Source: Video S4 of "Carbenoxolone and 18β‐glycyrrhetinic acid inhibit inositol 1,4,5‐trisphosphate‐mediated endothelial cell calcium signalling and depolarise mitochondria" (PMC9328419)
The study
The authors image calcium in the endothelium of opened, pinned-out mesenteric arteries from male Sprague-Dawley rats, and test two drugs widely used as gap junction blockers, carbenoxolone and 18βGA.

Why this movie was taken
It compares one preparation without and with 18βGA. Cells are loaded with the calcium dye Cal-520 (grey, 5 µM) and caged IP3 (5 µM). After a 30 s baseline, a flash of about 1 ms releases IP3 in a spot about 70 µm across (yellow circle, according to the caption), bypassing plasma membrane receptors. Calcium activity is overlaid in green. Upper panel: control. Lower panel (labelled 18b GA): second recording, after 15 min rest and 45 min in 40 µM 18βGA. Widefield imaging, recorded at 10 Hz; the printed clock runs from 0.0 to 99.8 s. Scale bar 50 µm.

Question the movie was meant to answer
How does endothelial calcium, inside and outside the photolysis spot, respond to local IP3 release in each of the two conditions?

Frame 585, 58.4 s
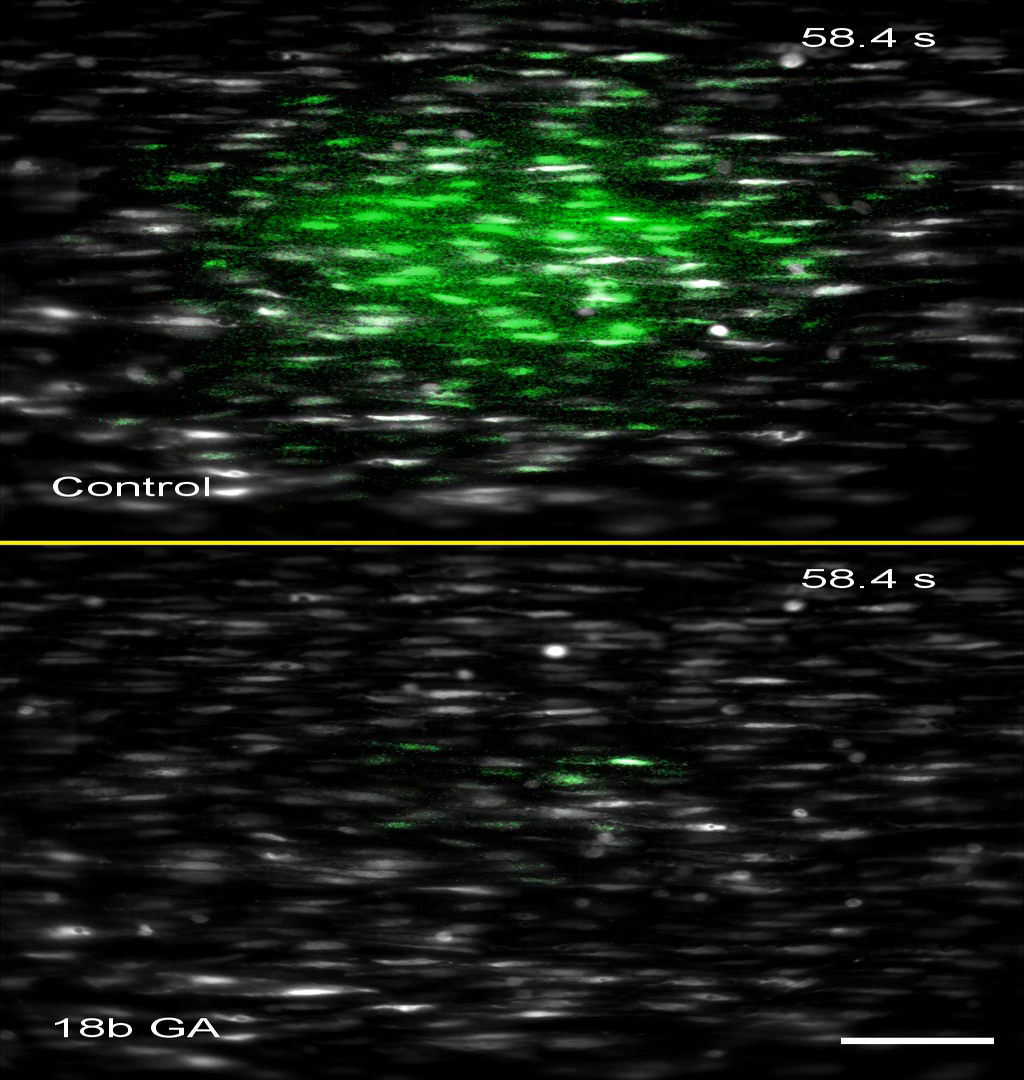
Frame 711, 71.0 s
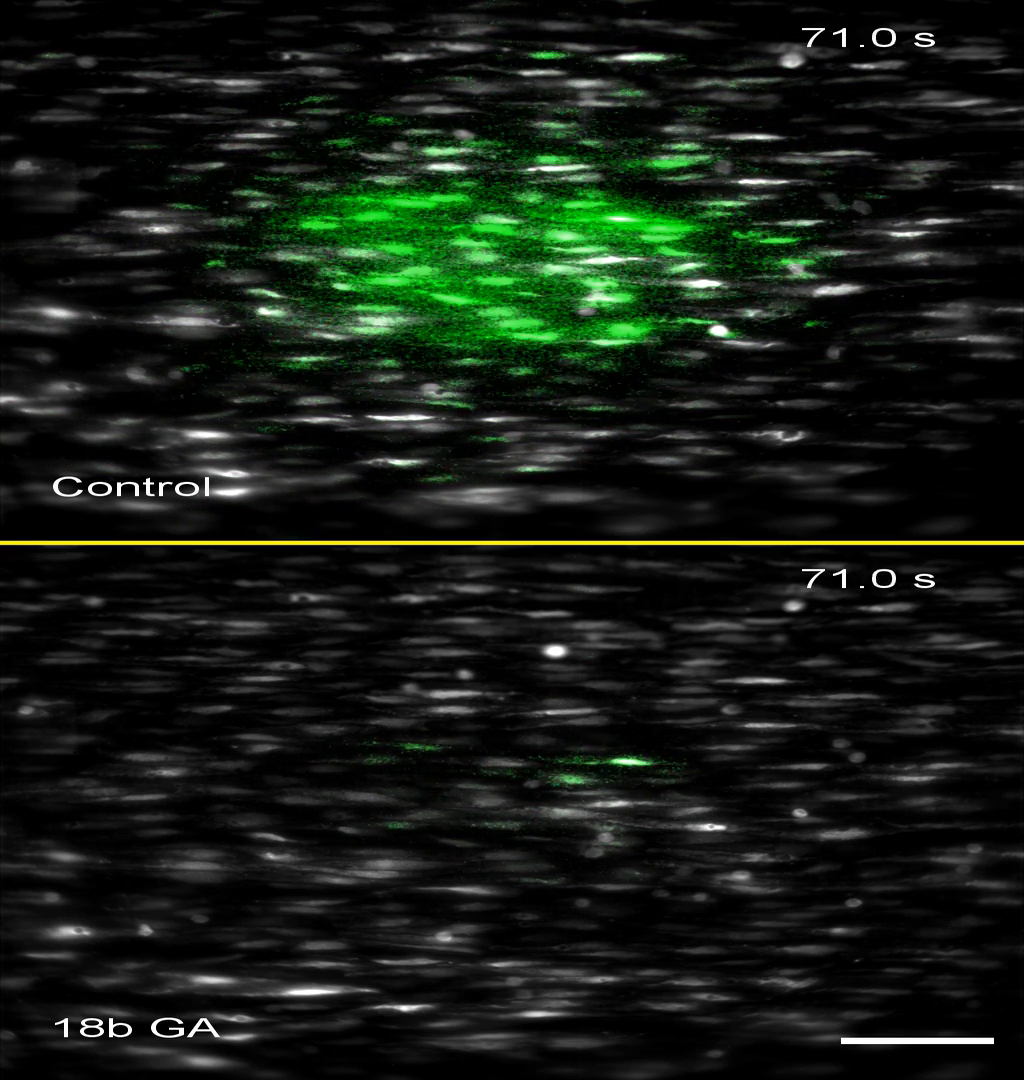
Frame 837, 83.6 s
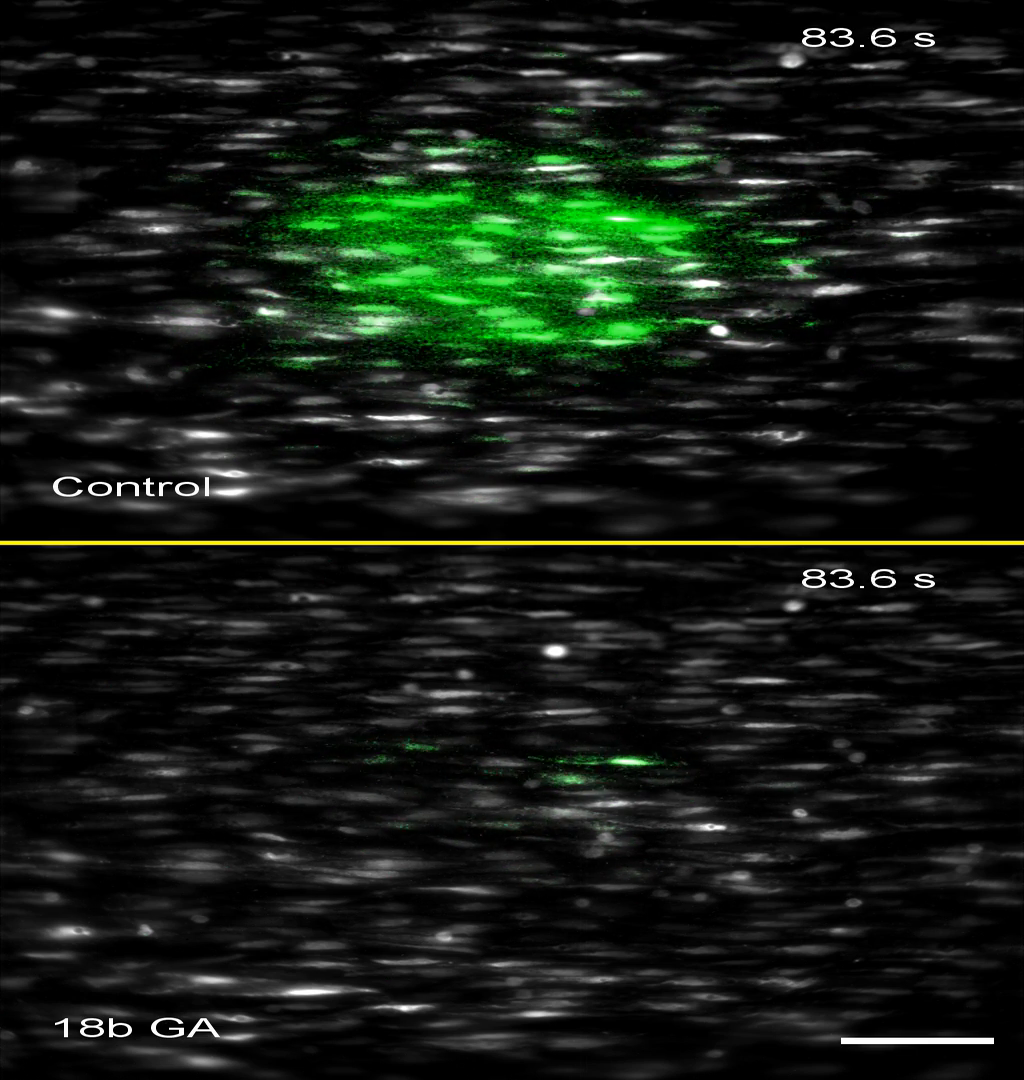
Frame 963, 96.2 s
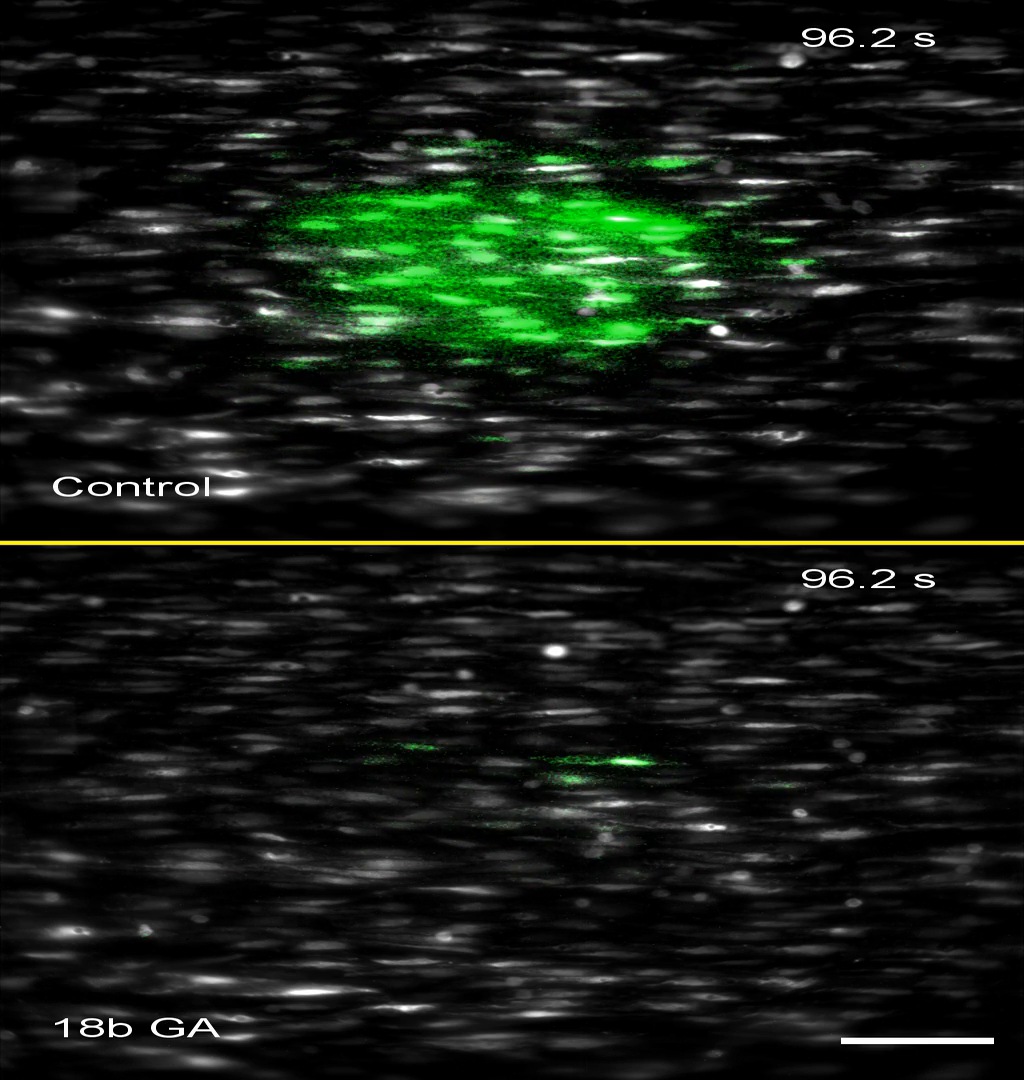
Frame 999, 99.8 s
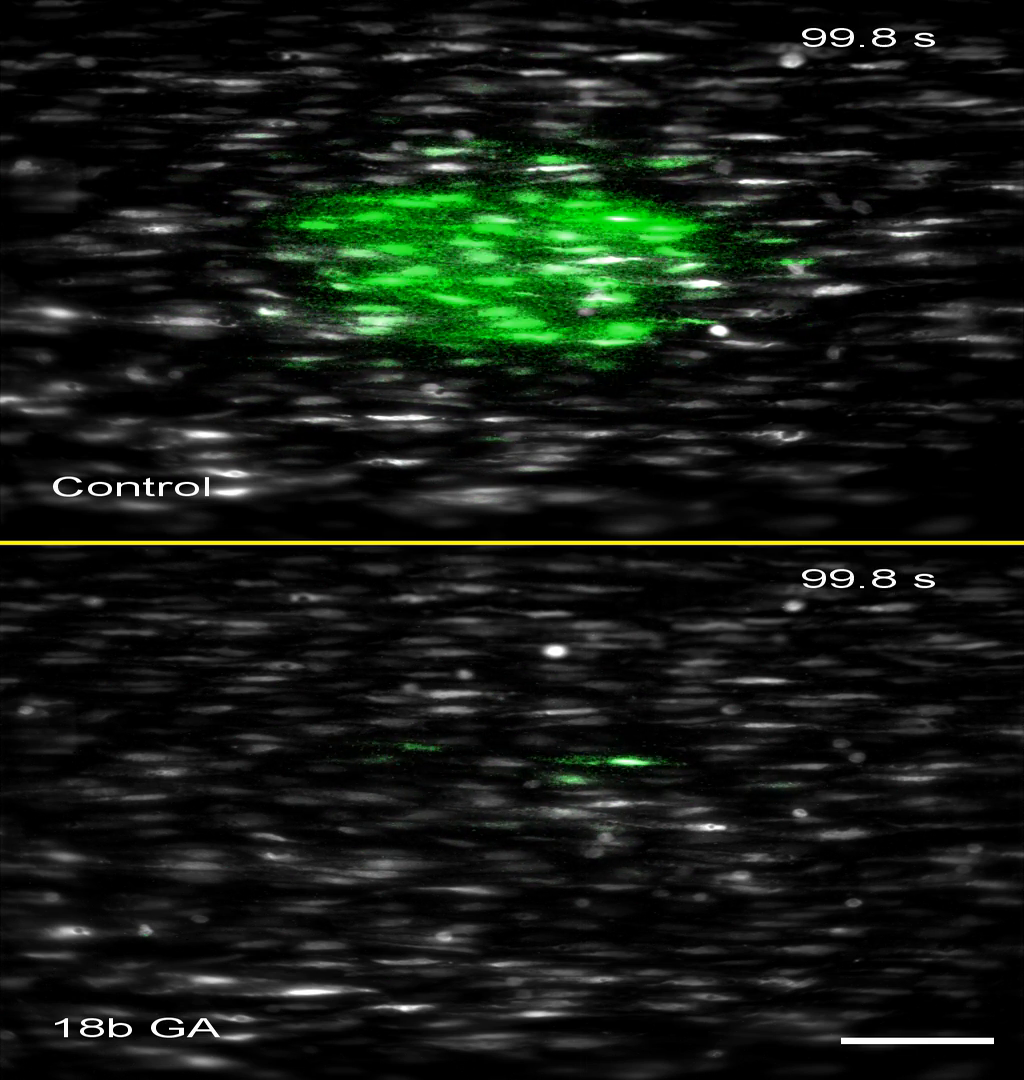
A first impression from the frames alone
Photolysed cells gain calcium a second time, tens of seconds after a 1 ms IP3 release. Seen: activity in the spot falls to a low near 63 s, then climbs by about a quarter by 99.8 s while the surrounding sheet keeps clearing. Background knowledge: a single dose of IP3 that is broken down should let calcium fall steadily. Inference: something starts or persists in these cells, such as store-operated entry, calcium-stimulated phospholipase C, mitochondrial calcium return or slowed extrusion. The notes report the same late rise in drug-free companion runs, so it is probably not an accident of this preparation. Flash injury is less likely, given the reported lack of response to flashes without caged IP3, but that check may not have covered a slow rise a minute later.

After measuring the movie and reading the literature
Calcium rises again after one IP3 flash
After one brief flash that releases IP3, 84 of 88 artery lining cells inside the lit spot (four recordings, three preparations) show a calcium spike, a dip about 17-33 s later and a slow second rise; the authors' own graphs show it, the parts of their text I read do not discuss it, and its cause is untested.

The deciding tests for cause, a calcium-free bath after the flash, channel or phospholipase block, and a long flash-only recording, are not in these movies, so only the observation can be confirmed.

A one-millisecond flash frees IP3 in a patch of artery endothelium. The first reader saw the control patch brighten again after about 63 s. That is correct. The in-spot overlay peaks at 165, falls to about 92 at 63 s and ends at 114, up 24%, while rings beyond 1.7 spot radii keep falling. Twenty of 23 in-spot cells rise; across the four drug-free recordings from three preparations it is 84 of 88. The grey layer does not shift, and the S4 far field is dark at the end. The other three recordings rise more, by 65, 133 and 275%.

Three measurements narrow the claim. The rise is not confined to lit cells: its half-maximum area is 1.1 to 2.8 circles, wider than the first-frame zone, and 97 of 108 cells just outside also rise. Clearing of the surroundings holds in S4 but not for nearby rings in S2 and S3. S3 also creeps brighter everywhere, though far less than in its spot.

The likeliest explanation is the ordinary two-phase response: store release, then slow calcium entry. It is inferred. Rise follows first peak in three of four recordings, but not in the fourth, and resting brightness confounds it. In one example field the late rise is visible at 63-100% flash power but not at 27%. ACh without a flash also gives two phases, but the agonist stays on. Phospholipase-driven IP3 is a live rival. Flash injury and a fluorescent cage by-product are less likely: two drug recordings with the same flash show no comparable rise, and the group reports no response to flashes without caged IP3, duration unstated. The drugs also removed most release, so this is not decisive.

The source paper already plots the phenomenon as F/F0 single-cell traces in Figures 3c, 4a, 4c, 5 and 7a; Figure 6a control lacks a clear rise. This shows it is not merely overlay scaling. The text read and searched analyses peaks and cell numbers without comment on the second phase. The finding is real and repeatable, already in print as curves, and of a familiar kind; only the counts and extent are added here.

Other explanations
1) PLC / cell-made IP3 sustaining release, 17%: same group reports PLC- and Gq-dependent regenerative IP3 production (PMC12243451); against, PI4K inhibition and FR900359 left the average in-spot response unaltered, with no late-phase value in the passages read. 2) Mitochondrial return or slowed extrusion, 10%: untested. 3) Flash injury or UV stress, 10%: locality fits; against, no rise in 2 drug recordings with the same flash, repeat 2 responds fully after 30 min, and the group reports no detectable response to flashes without caged IP3 (PMC6341391; duration not stated). Not excluded, because the drugs could also block injury-related entry. 4) Fluorescent by-product of the dimethoxynitrobenzyl cage, 5%: chemistry known (PMC6748988); group papers name that cage, not confirmed for this paper; against, no comparable rise under drug, and the rise zone differs between repeats of one field (2.82 and 1.67 circles), though a second flash meets less cage. 5) Drift, focus or scaling, 3%: no shift and zero late far-field in S4. Against my reading, S3 control has a whole-field creep (far green 4.7 at 63 s to 10.0 at 98 s; grey correlation down to 0.987), but its spot rises by 60.

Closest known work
Nearest: PMC9328419 (opened), the same experiment, late rise drawn in Figs 3c, 4a, 4c, 5, 7a; what is left as new is only the count, the timing of the dip and the spatial extent of the rise. PMC12243451 (opened, passages): same group and stimulus, wave spread over first 5-10 s; no late in-spot rise in the passages read. PMC6341391 (opened, passages): same tissue and uncaging, flash-only control. PMC6891240 (opened, passages): same uncaging with H2O2, peak responses. PMC6748988 (opened, passages): cage by-product fluorescence. PMC3716919 (not opened, abstract opening): agonist-evoked biphasic calcium, the general known kind.

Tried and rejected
X-y drift (none); saturation (late values below peak); global creep (not in S4, small in S2 repeat 1, clear in S3); confinement to the drawn circle (rejected); a claim that rise scales with release (weakened: 3 of 4 recordings only and confounded by resting brightness); a split between release and late phase under 18bGA at 20 min versus flash power (not claimed, axes and releases differ); digitising figure traces (files not in the sandbox).

